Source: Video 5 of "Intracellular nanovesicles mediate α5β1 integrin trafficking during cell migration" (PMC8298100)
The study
The authors study TPD54, a member of the TPD52-like protein family found on intracellular nanovesicles (small transport vesicles about 30 nm across). They deplete or overexpress these proteins in cultured human cells and follow cell movement on flat substrates and in 3D matrices.

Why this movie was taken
It is part of the tests in a 3D setting. Cells move in cell-derived matrix (CDM), an elastic 3D matrix of fibrillar collagen and fibronectin. Left panel: control siRNA (siControl). Right panel: siRNA against TPD54 (siTPD54). The caption heading and main text say the cells are A2780 human ovarian carcinoma cells (a line stably expressing Rab25), but the caption body says RPE1; A2780 is more likely. The grey image is transmitted light, with no fluorescent marker shown. Coloured lines are tracks of individual cells; no meaning is given for the separate colours. The clock (hours:minutes) runs from 00:00 to 16:00 over 97 frames, so about 10 min per frame. 20× objective; scale bar 100 µm.

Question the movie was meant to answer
How do cells move through the 3D matrix over 16 h with control siRNA and with TPD54 siRNA, and does their movement differ?

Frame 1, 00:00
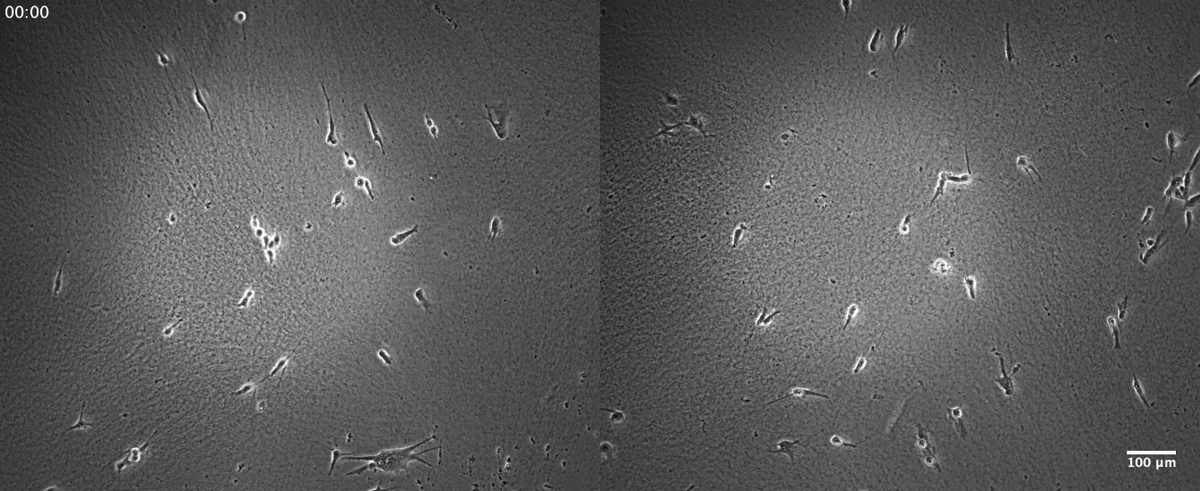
Ovarian carcinoma cells (probably A2780-Rab25) are migrating as sparse individuals and small clusters within a fibrous collagen and fibronectin matrix. To move, such a cell extends an actin-rich process, grips the fibres through integrins, pulls its body along with actomyosin and releases its rear. Integrins must be continually internalised and returned to the surface. In other work on this line, Rab25 helps recycle the fibronectin receptor α5β1 near the tips of long pseudopods, promoting invasion in 3D. TPD54 sits on small transport nanovesicles, so its depletion tests whether this traffic supports migration; neither integrins nor vesicles are visible here.

At time zero, many cells in both conditions are already spindle-shaped, several with a bulky body and one long, thin process, showing that they have attached and polarised. In the control close-up, two elongated cells lie nearly parallel, probably guided by matrix fibres, whose faint streaks run through the background. Other cells are compact and phase-bright, so they may be weakly spread, dividing or dying. TPD54-depleted cells also elongate, so depletion does not abolish polarisation. Tracks are still only points: a single frame cannot reveal which end leads, or how speed and persistence compare.

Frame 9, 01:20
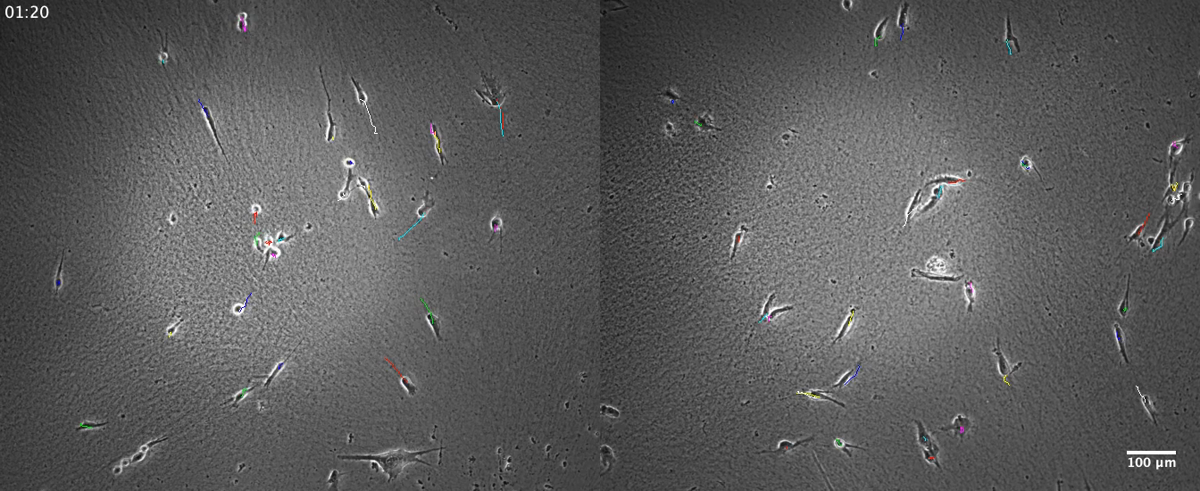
Both populations are now migrating, unevenly. In the control, the fastest cells advance about 70 µm in 80 min, roughly 1 µm/min. One draws its bulky body behind a broad protrusion, so the process end leads there, fitting front adhesion followed by actomyosin pulling and rear release. Of the two parallel elongated cells, one travels along its long axis while its neighbour barely moves, so alignment, presumably fibre-guided, does not ensure travel.

Another control cell moves, then rounds and stalls by about 00:50, perhaps preparing to divide. A round control cell becomes a doublet by 00:10, supporting division as one explanation for the compact cells.

TPD54-depleted cells still elongate and move, one coming alongside a pair. Many of their tracks look shorter than the fastest control tracks, but control cells also linger, so this remains provisional. The untracked rod that rapidly shifts and swings in the depleted field is probably loose material rather than a migrating cell.

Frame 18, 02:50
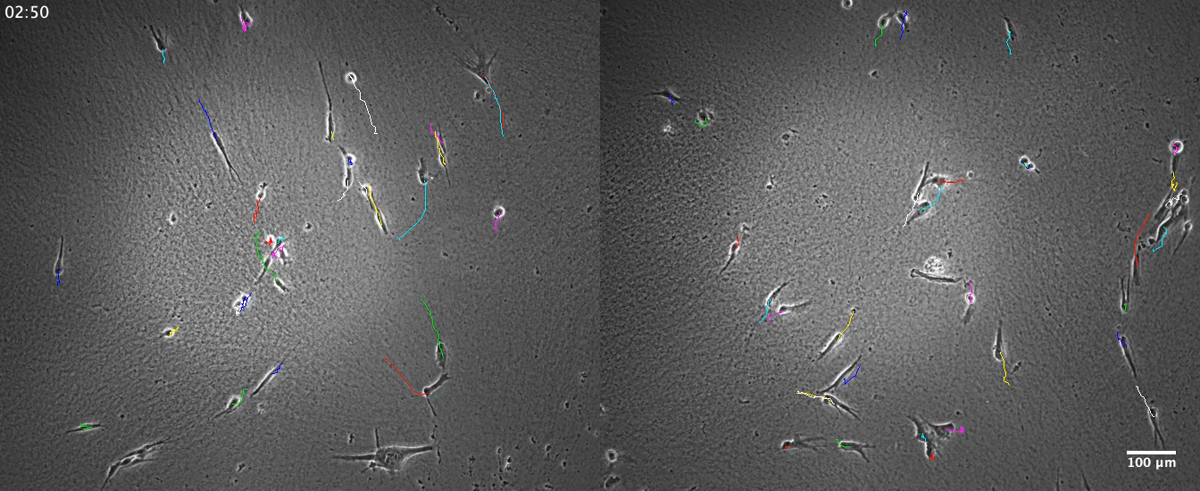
Division now shapes movement alongside crawling. The control cell that had stalled and rounded splits by 01:40, supporting the earlier suggestion, and its probable daughters stay together. Another round control cell becomes a doublet at about 01:50, and its products are lengthening again by 02:40. A third travels behind a long leading process, then draws it in and is round by 02:30, perhaps entering mitosis. Mitotic rounding weakens adhesion, so such pauses are not necessarily migration defects.

Control cells also turn: one curves onto a new heading and covers about 70 µm, while another slows, widens its front and extends a new process sideways, probably as competing protrusions reset its polarity. A cell escapes the small cluster, so contact there is not permanent.

TPD54-depleted cells are not immobile. One near the cluster elongates and moves well beyond it, about 110 µm from its start; a compact cell respreads, and another becomes a probable dividing doublet. The typical tracked cell has gained about 40 µm in either condition, although the coloured paths lengthen faster overall in the control.

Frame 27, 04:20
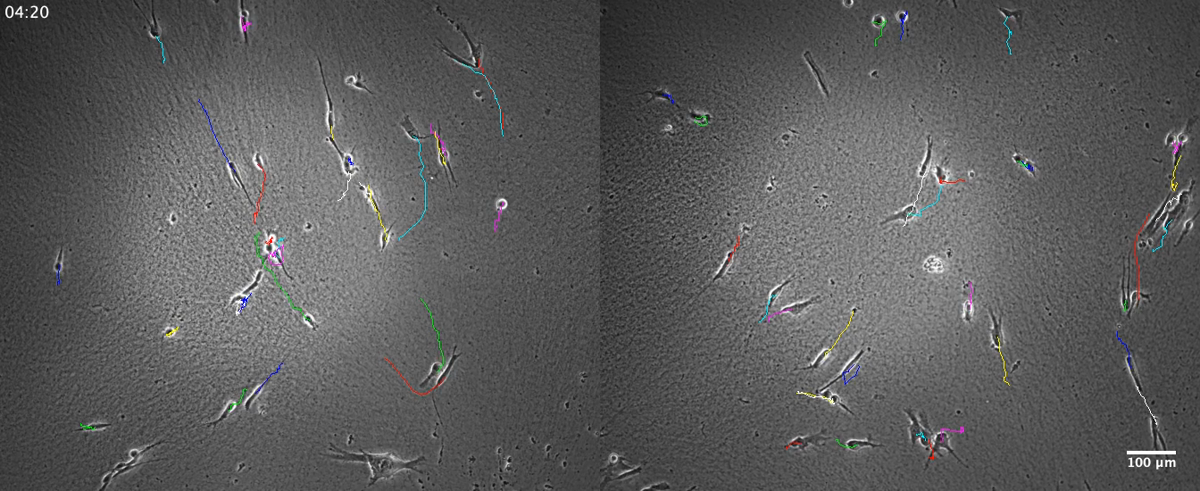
Control cells are sustaining directed crawling where their polarity holds. The cell that left the small cluster covers about 100 µm in 90 min on an almost straight path, keeping a short body. Another control cell goes as far, but its front narrows, then fans out sideways, so speed needs no single shape. Two other control cells meet and lie side by side; the first stops advancing, which could reflect contact inhibition or shared fibres.

The control cell that had rounded by 02:30 is a doublet by 03:20, confirming mitosis. A round TPD54-depleted cell also divides by 03:10, and an earlier depleted doublet respreads, so depletion does not block division or re-adhesion.

Depleted cells keep travelling: one is now about 180 µm from where it started. The typical tracked cell has gained 50–55 µm in both conditions; the difference lies in the fastest few, with four controls but one depleted cell beyond 150 µm. That suggests fewer long runs after depletion, not a general halt. The untracked rod travels at about 6 µm/min without changing shape, supporting passive drift.

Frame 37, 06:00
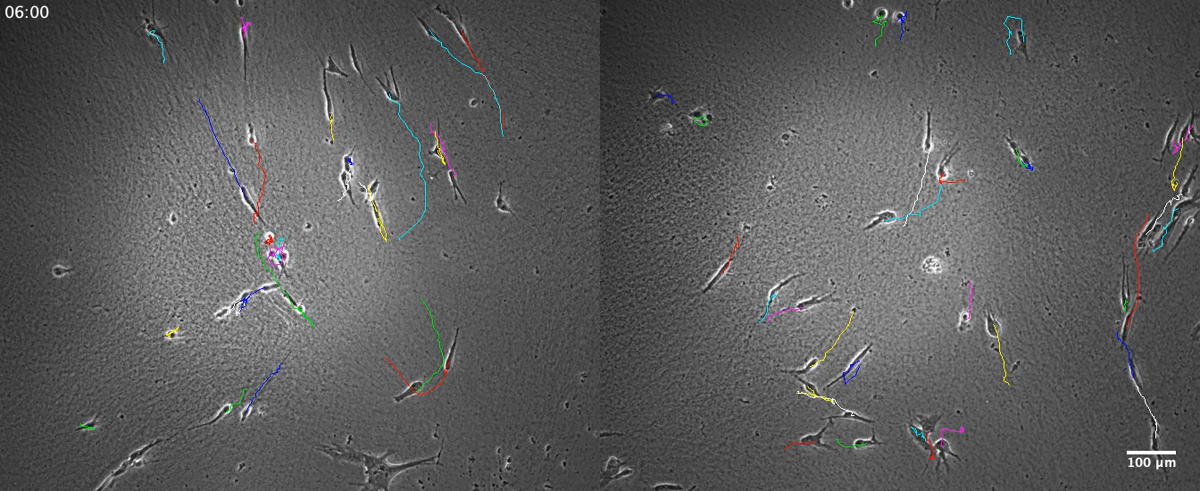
Contact redirects the control cells rather than simply stopping them. The two that had met side by side slide past one another and separate by 06:00, weakening lasting contact inhibition as the explanation for the earlier halt. The cell that escaped the cluster loses its persistence: from about 05:10 it doubles back along its own track, while a neighbour extends a process that reaches it by 06:00. Faint curved lines beside this pair may be matrix fibres under traction. Another control cell keeps its heading for nearly 100 µm, though its front forks into prongs, so competing protrusions need not cost direction.

The round control cell forms a doublet by about 04:50 and is respreading by 06:00; its track ends, so division also cuts records short.

Among TPD54-depleted cells, one advances steadily behind a long process and another loops back at the field edge. A third, round at 03:50, has divided by about 04:50, and its daughters crawl apart. Typical net displacement is again alike, about 65 µm since the start in each condition, but seven control cells and only one depleted cell exceed 150 µm. Depletion seems to thin out the long, persistent runs without loss of elongation.

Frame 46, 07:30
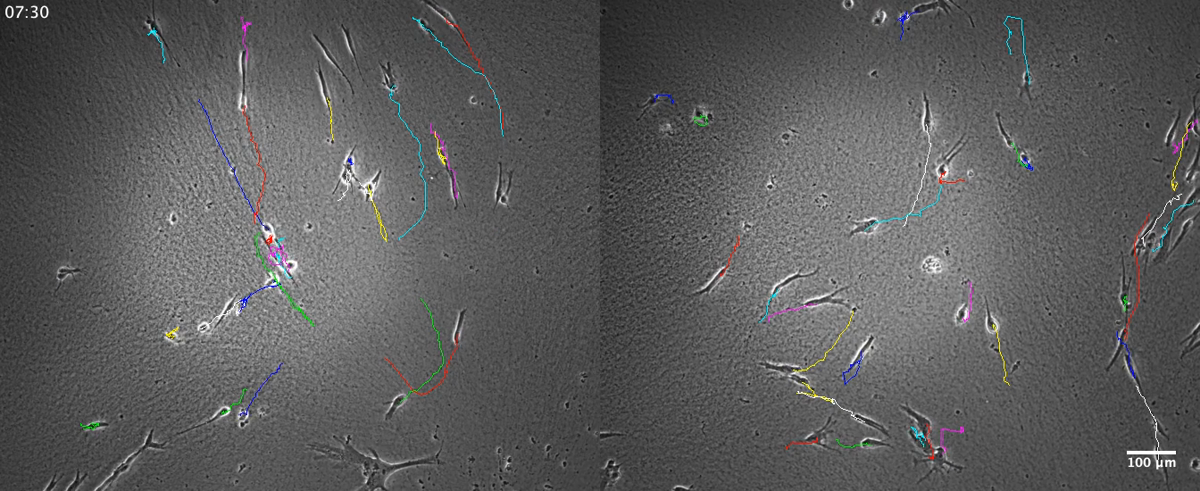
Control cells are converging again on the small cluster. The cell that doubled back retraces its path and rejoins it, while another arrives straight from the opposite side by about 07:20. They may be reusing fibres or a trail they remodelled, or attraction may contribute; the movie cannot separate these. A third, compact cell instead crawls about 70 µm away from the cluster, until it meets the long, thin process of another control cell coming the opposite way, so convergence is not general. An elongated control cell pulls in its tail, becomes multi-pronged and touches its neighbours, fitting rear release followed by lost polarity. The cell at the end of the nearby chain rounds by 07:20, perhaps entering mitosis, and a spindle-shaped one elsewhere abruptly contracts into a lobed body at 07:30.

Among TPD54-depleted cells, the one that looped back now covers roughly 90 µm, and a round cell respreads into a long one. Fast crawling is therefore possible after depletion, though residual TPD54 could explain it; several others gain little.

The curved lines noted at 06:00 vanish by 06:20, favouring drifting material over fibres under traction.

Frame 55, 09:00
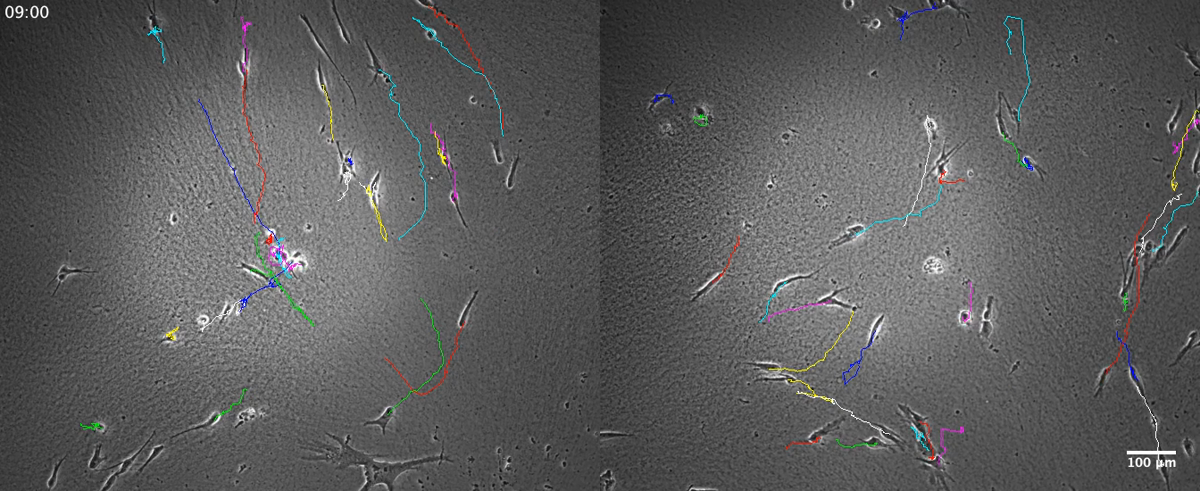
TPD54-depleted cells can migrate quickly for short periods. One leaves the chain at the field edge, moving about 75 µm, and another crawls roughly 70 µm to a neighbouring pair by about 08:40, then slows on contact. Both match a fast control cell, which advances about 70 µm until it lies alongside the cell it met head-on. Depletion therefore leaves the crawling machinery usable in at least some cells.

Mitosis explains one pause: a depleted cell rounds by 07:40, is a doublet at 08:00, and its daughters respread by 09:00. Rounding is not always division, however. Another depleted cell retracts its process, is round by 08:30, and is lengthening again as a single body by 09:00. The control cell that contracted at 07:30 breaks into a granular mass by 08:10 and does not respread, fitting apoptotic blebbing.

Among controls, the multi-pronged cell regains one dominant process without travelling far, so repolarisation precedes movement. Another pushes its leading tip about 40 µm ahead while its body hardly follows. A spindle-shaped cell extends out of the cluster, as a round cell at its opposite edge becomes irregular by 09:00, perhaps blebbing, dividing or respreading.

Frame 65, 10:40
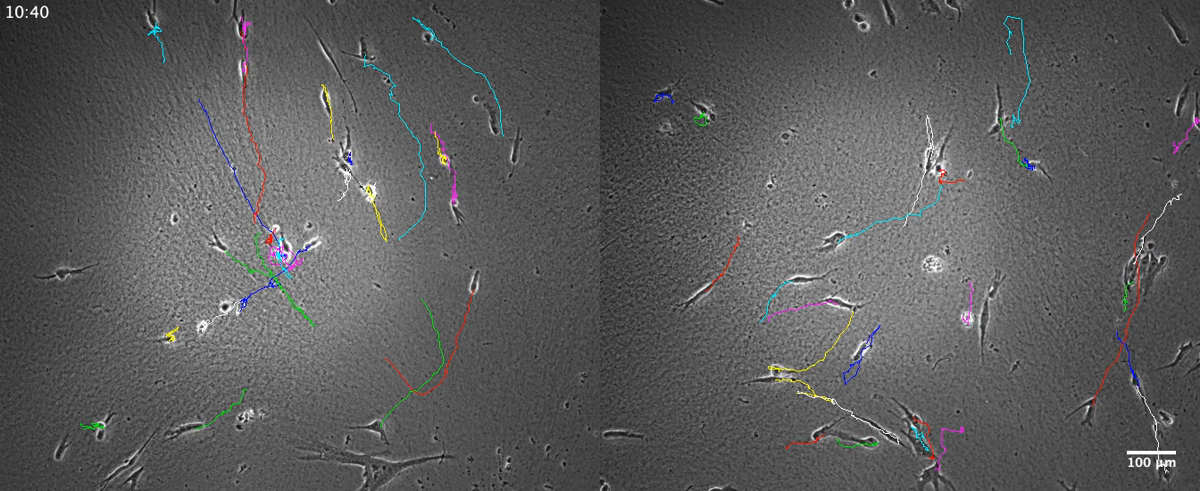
Control cells are dispersing from the cluster again, so convergence there was temporary. The spindle-shaped cell crawls roughly 80 µm away, while the irregular cell at the opposite edge lengthens outward by 09:30, favouring respreading over death. The two control cells that met head-on pass one another, and one continues on its original heading. Elsewhere, a control cell's body catches up with its long process, which shortens, as expected if the adhered front bears actomyosin pulling. Another loses its leading process by 09:30 and later grows a forked one with little net travel; its earlier front adhesions were probably not stable.

TPD54-depleted cells still vary. One at the field edge advances about 70 µm, splaying its front, while the cell that had rounded at 08:30 doubles back to a neighbour, so reversal cancels much of its displacement. A third, round since 09:00, shows no clear doublet and looks granular by 10:40, making damage more likely than mitosis.

The control cell that had regained one process rounds by 09:30, but stays ragged through 10:40 without separating into daughters, so injury rivals mitosis as the cause. Several tracks disappear near field edges in both conditions, so the tracks remaining understate distances already covered.

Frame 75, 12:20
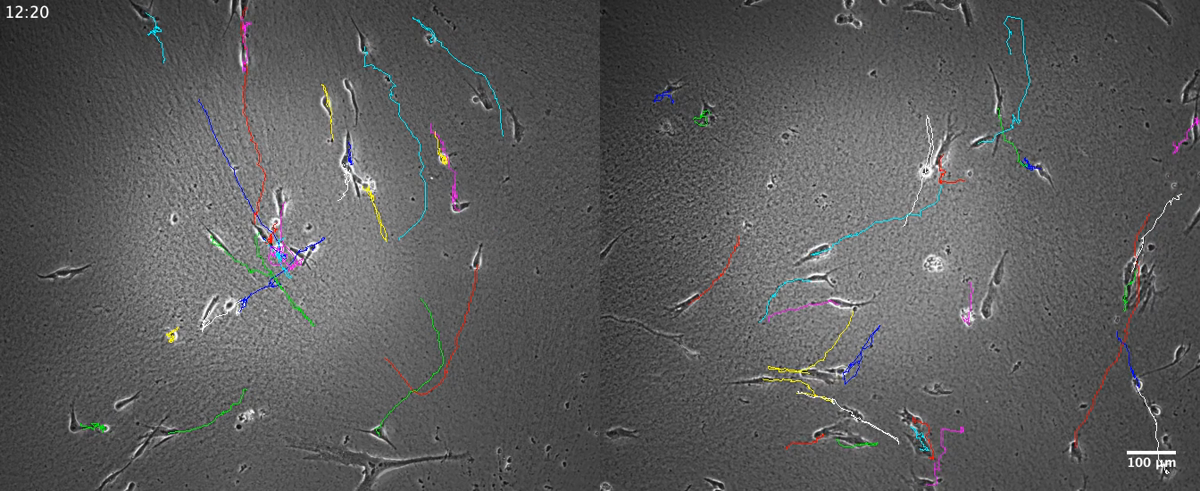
Control cells now show both ends of the crawling cycle, protrusion and rear retraction. One moves about 95 µm out of the cluster behind a broad front. A very thin, untracked control cell roughly halves its length, from about 175 to 95 µm, as its upper end draws in and its lower end advances only slightly. This fits actomyosin contraction after rear adhesions release. The forked cell across the field loses its prongs and curls sideways. In the chain, a round cell gives way to side-by-side elongated cells, probably respreading daughters.

Among TPD54-depleted cells, one advances roughly 90 µm, mostly by 11:50, then becomes compact. Another travels about 75 µm away from an elongated neighbour. These match the fastest control here and outpace most others, so any migration defect is not uniform. A depleted cell rounds by 11:50, perhaps entering mitosis; a compact, granular one neither splits nor respreads, making damage or death plausible. The wavy strand passing through is probably drifting material, not a protrusion.

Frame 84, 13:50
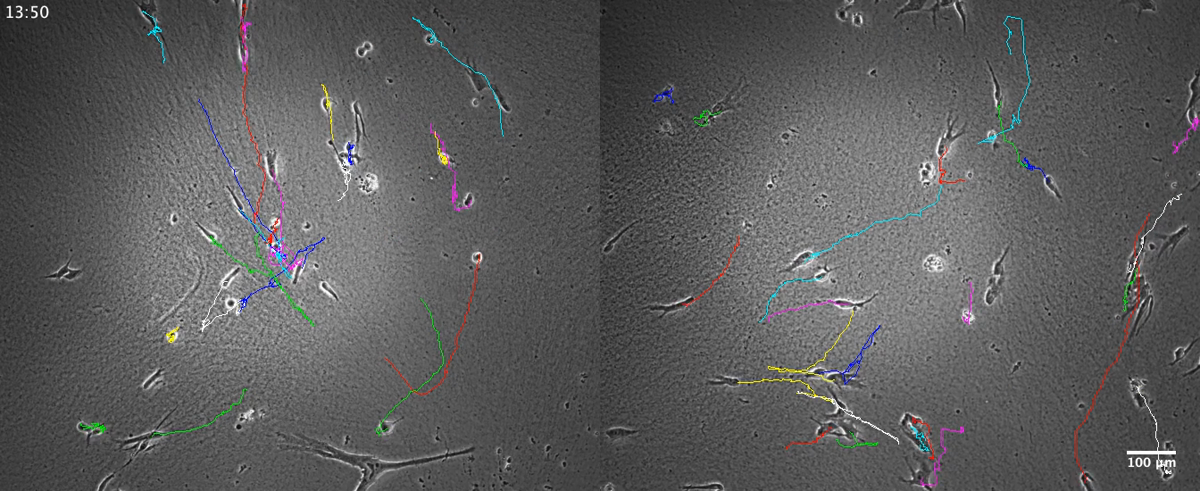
Control cells at the cluster again detach and crawl outward. One climbs about 70 µm, and an elongated neighbour follows a different line for a similar distance. Two cells lying side by side at the opposite edge separate by about 13:00, and one keeps moving away. Dispersal in several directions argues against a shared pull toward or away from the cluster, though local fibres could still guide each path.

Other controls stop to divide or die. A far-travelled cell rounds and is a doublet by 13:50, while two more round up, perhaps for mitosis. The cell that had stayed ragged since 09:30 is a loose granular mass by 12:50 and never respreads, favouring apoptotic blebbing over mitosis.

Among TPD54-depleted cells, one that was round at 12:20 becomes two- to three-lobed by about 13:40; division is likely, but blebbing is not excluded. One crawls roughly 75 µm to the field edge, matching the fastest control in this interval, and another spreads several processes with little travel. Tracked cells in both conditions typically gain only about 20 µm, so no general deficit shows here. The granular depleted cell remains unchanged, strengthening damage or death.

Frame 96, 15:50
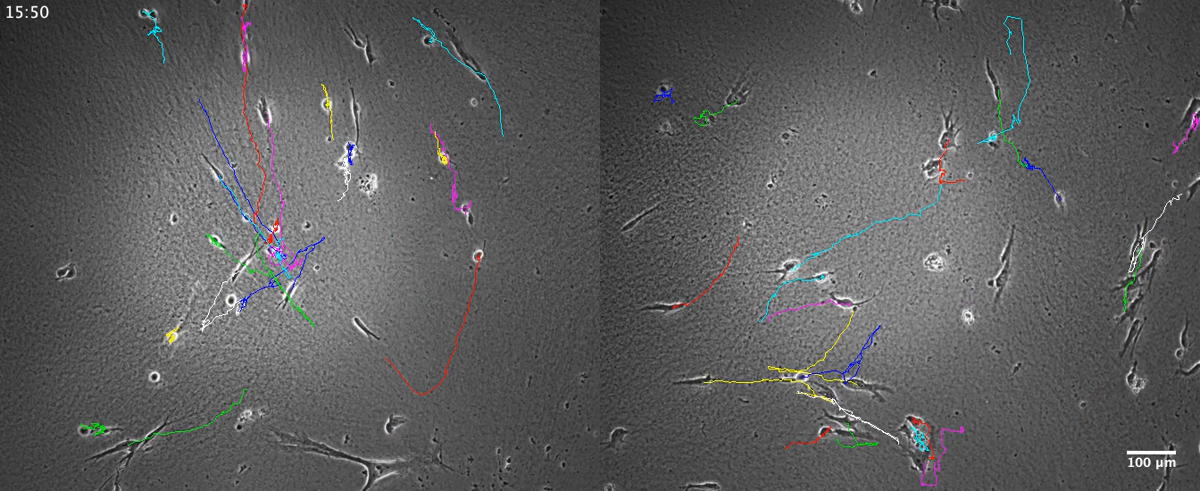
Control cells keep leaving the cluster in different directions, showing that directed crawling persists late in the recording. One advances about 105 µm, drawing its ragged front into a slim rod and then splaying it again. A neighbour covers roughly 75–80 µm, while an untracked spindle on the opposite side crawls outward by about 100 µm. Another instead extends a thin process back into the cluster. Polarity is not permanent: an earlier emigrant shortens and is compact by 15:10. Two other control cells round up, perhaps for mitosis, while the round cell whose track ends by 14:50 becomes irregular and respreads, probably after division.

TPD54-depleted cells still polarise: one travels about 60 µm and another stretches into a long spindle. Others splay their fronts or shift only slightly, as do many tracked controls, so the typical displacement over these two hours is small on both sides. The longest runs are still in the control, but this interval gives no evidence of a general deficit. Dividing cells, lost tracks and residual TPD54 mean any difference needs quantification across many cells, and vesicle traffic remains an inferred cause.

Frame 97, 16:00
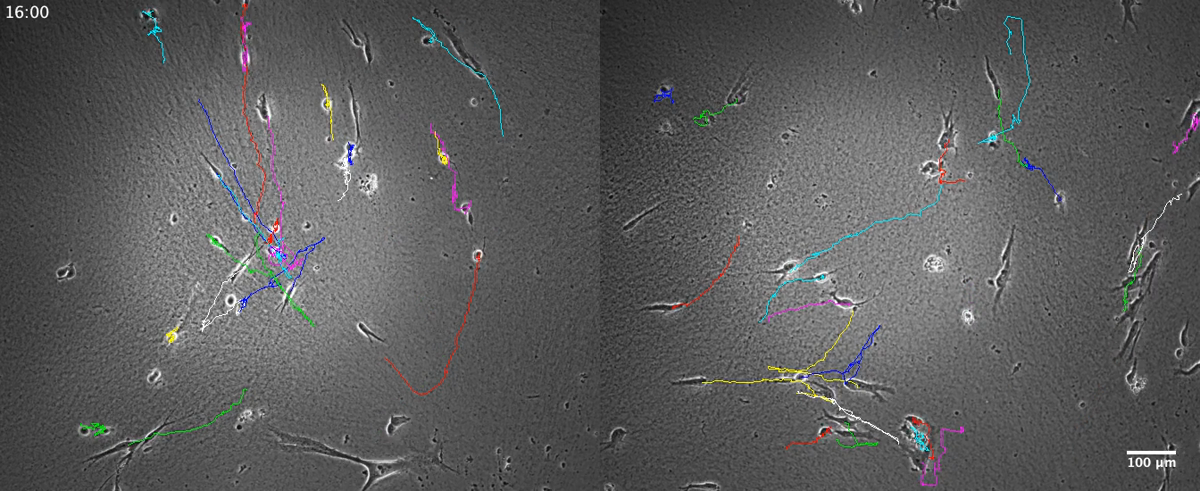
Little crawling is resolved in these last 10 min, as expected of cells whose fastest pace was about 1 µm/min. An untracked control spindle advances roughly 10 µm outward along its own axis, while the emigrants from the cluster keep their shapes and barely move. The control cell that had rounded below the cluster now looks two-lobed, probably because it is dividing, which favours mitosis over death for that cell. The granular control masses are unchanged and still look dead. TPD54-depleted cells remain polarised, without an obvious change in position.

The surviving paths argue against a general loss of movement after depletion. Their typical extent is nearly the same, about 115–120 µm in each condition. What differs is the far end: the top quarter of control paths spans about 290 µm or more, against about 170 µm for depleted cells, although one depleted cell has gone several hundred µm. Any defect here is therefore partial, concentrated in the longest runs, and uncertain with about twenty paths a side. Measuring it requires speed and persistence from many cells, and impaired integrin recycling remains only a possible cause.

